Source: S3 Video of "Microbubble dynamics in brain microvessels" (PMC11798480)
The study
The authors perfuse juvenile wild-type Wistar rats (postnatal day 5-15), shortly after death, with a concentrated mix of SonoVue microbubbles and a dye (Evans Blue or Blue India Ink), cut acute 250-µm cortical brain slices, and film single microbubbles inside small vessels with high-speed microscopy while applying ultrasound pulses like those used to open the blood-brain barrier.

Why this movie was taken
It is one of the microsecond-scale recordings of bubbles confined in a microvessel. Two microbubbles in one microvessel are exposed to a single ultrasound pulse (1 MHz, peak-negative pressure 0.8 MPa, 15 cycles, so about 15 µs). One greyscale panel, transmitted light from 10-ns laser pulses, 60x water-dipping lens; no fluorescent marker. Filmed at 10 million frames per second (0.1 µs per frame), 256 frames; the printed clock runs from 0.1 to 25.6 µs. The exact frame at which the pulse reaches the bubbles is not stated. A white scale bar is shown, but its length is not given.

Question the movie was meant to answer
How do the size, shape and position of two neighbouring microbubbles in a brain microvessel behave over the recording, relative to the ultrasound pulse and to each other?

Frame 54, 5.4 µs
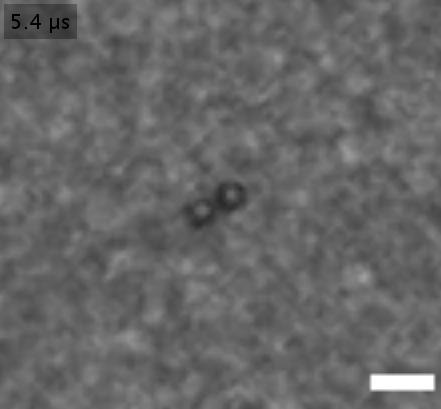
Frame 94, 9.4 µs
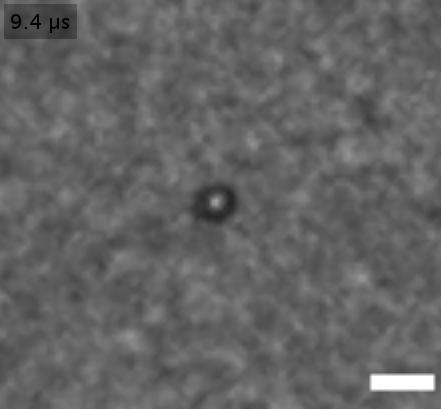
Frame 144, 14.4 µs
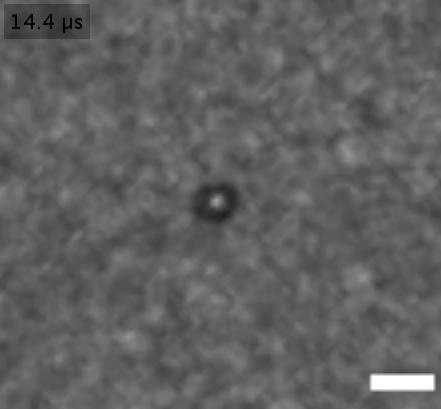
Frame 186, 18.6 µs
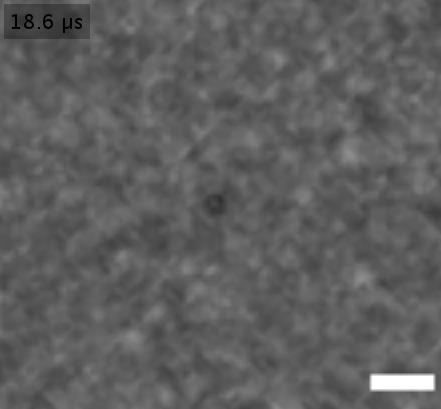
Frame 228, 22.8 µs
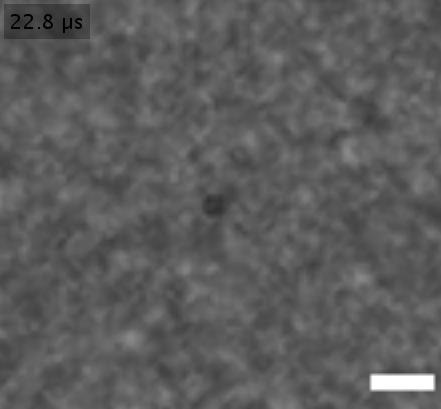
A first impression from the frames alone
The merged bubble grows nearly round but collapses more elongated. Seen: during growth the gas core is compact and nearly round (frames 94, 124, 144, 154). Midway through collapse it is clearly elongated along the old common line (frame 139), and it is still slightly oval when small at frame 161. Size alone therefore does not set its shape; the direction of motion matters. Established: the pointed ends of an elongated free bubble usually fall in fastest, and a tube with rigid walls supplies liquid mainly along its axis. Both should shorten the long axis during collapse, the opposite of what is seen. Inference: inflow from the sides dominates, perhaps because a stretched vessel wall and tissue recoil inward (invagination) and squeeze the bubble sideways. If so, bubble shape could report wall motion although the endothelium is unresolved. A shape oscillation seeded by fusion and repeating with the drive is the main alternative.

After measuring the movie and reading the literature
Vessel bubbles collapse longer than they grow
In three of five filmed bubbles measured in brain microvessels, each at ten million frames per second, the bubble is more stretched along the vessel during collapse than at the same size during growth; why this happens was not tested, and the pictures do not show a rebounding vessel wall squeezing it.

What could not be tested comes first: the paper films no bubble in free fluid and the wall is unresolved in S3, so the cause of the effect is open.

Two bubbles in a brain microvessel fuse at about 5.8 us and the product pulsates with the 1 MHz drive. The first reader saw that it looks round in growth and oval in collapse. Measurement confirms this in 9 of 10 cycles at three thresholds. At equal area, length over width along the vessel is 1.30 in collapse against 1.06 in growth at frame 139, with noise of 0.02. The tenth cycle does not show it.

Fusion is not required. S1, one unfused bubble, shows the same loop along its vessel in nearly every collapse frame (37/38 to 39/39), and S2 in 12-13 of 13 cycles. In S7, sampled five times per cycle, one bubble leans for it and the extravasating one against it. The claim therefore covers three of five bubbles, all three filmed at 10 Mfps.

The account first given does not hold. Elongation is not produced mainly by inflow from the sides during collapse. It appears late in growth. The sides then turn first, by about 0.04 us in S3 (9-10 of 10 cycles) and S1 (14/15 to 15/15); the lead is weaker in S2 (12/13, 12/13, 8/13). In the largest collapse step the ends fall fastest in every cycle counted: 10/10, 15/15 and 13/13. So the rule that pointed ends fall in fastest is obeyed, only late. Frame 161, cited as oval in collapse, is rebound.

In S1, bands at the vessel edge move inward as the bubble narrows, but at equal bubble width they sit about 1 px further out in collapse than in growth (20/25 and 21/25 frames). That gives no sign of a wall driving the bubble, though the shift is small and the bands may be fringes. The authors report no invagination in S1.

I infer, at about 55%, that wall and tissue reverse sideways motion before the liquid along the lumen reverses axial motion. A free shape oscillation locked to the drive is the main rival.

The source plots axial and radial radii for S2 (Fig 2B) without comparing growth and collapse, and shows S3 only as coalescence (Fig 2C). The nearest paper opened, PMC13091062, reports round growth and prolate collapse in large tubes, attributed to shock echoes. What is left as new is the repeating microvessel loop and its order of turn-around.

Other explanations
1. Wall recoil or invagination squeezes the bubble (first reader), about 15%. For: sides do fall slightly more in the first step (7-9 of 10 S3 cycles); S1 edge bands move inward as W falls (139.7 to 133.1 px apart, W 98.9 to 62.3). Against: in the largest collapse step the ends fall more in all 38 cycles counted in S1-S3; in S1 at equal W each band is about 1 px further OUT in collapse than growth (20/25 and 21/25 frames); authors found no invagination in S1. Limits: 1 px is small, bands may be fringes, one movie only, and the S3 wall was never measured.
2. Free shape oscillation locked to the drive, about 22%. For: repeats each cycle, stops in the last S3 cycle. Against: alignment with the vessel in three vessels. Not excluded.
3. Fusion-seeded shape as sole cause, about 3%: S1 is a single bubble. Fusion does add to early S3 cycles (peak L/W 1.54 at f67, 1.17 at f147).
4. Image lag, noise, contrast or threshold artefact, about 2%.

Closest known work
Nearest: PMC13091062 (opened in passages). Same: laser bubbles in cylindrical tubes are nearly spherical in early expansion, elongate along the tube and collapse prolate, with aspect ratio over time. Differs: millimetre bubbles in tubes of 8-18 mm radius, one laser-induced event, attributed to shock echoes. It cites narrow-tube elongation and liquid-column inertia, which I did not read in the original.

PMC11798480 (source, opened): axial elongation in S2, no phase comparison.
PMC13090523 (opened in passages): ellipsoidal, jetting bubbles in 600-800 um tubes; no area-matched comparison seen.
PMC10945333 (opened in passages): chick-membrane vessels, too slow for radial oscillation.

Left as new: the area-matched loop repeating each 1 MHz cycle in brain microvessels, and the turn-around order (sides first, then ends).

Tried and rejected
Rejected: image lag and noise; fusion as necessary cause. Threshold: sign holds at three fixed values, half-depth failed on some frames.

Corrected from my first draft: phase-averaged S1 bands suggested a lumen about 6 px wider in collapse at equal W (133 vs 127), but the lower band was noisy there (+-1.9). The per-frame test gives about 1 px per side, so I no longer claim a clear widening. The S2 lag, first given as about 0.65-0.7 frame, is only 8/13 positive at the third threshold.

Not run or not possible: free-fluid control (none filmed); S3 wall position (unresolved); pre-fusion bubbles in S3 (not measured). S7 is too coarsely sampled and mixed. Literature is limited to openly licensed PMC; older microvessel and hollow-fibre papers were not found there.

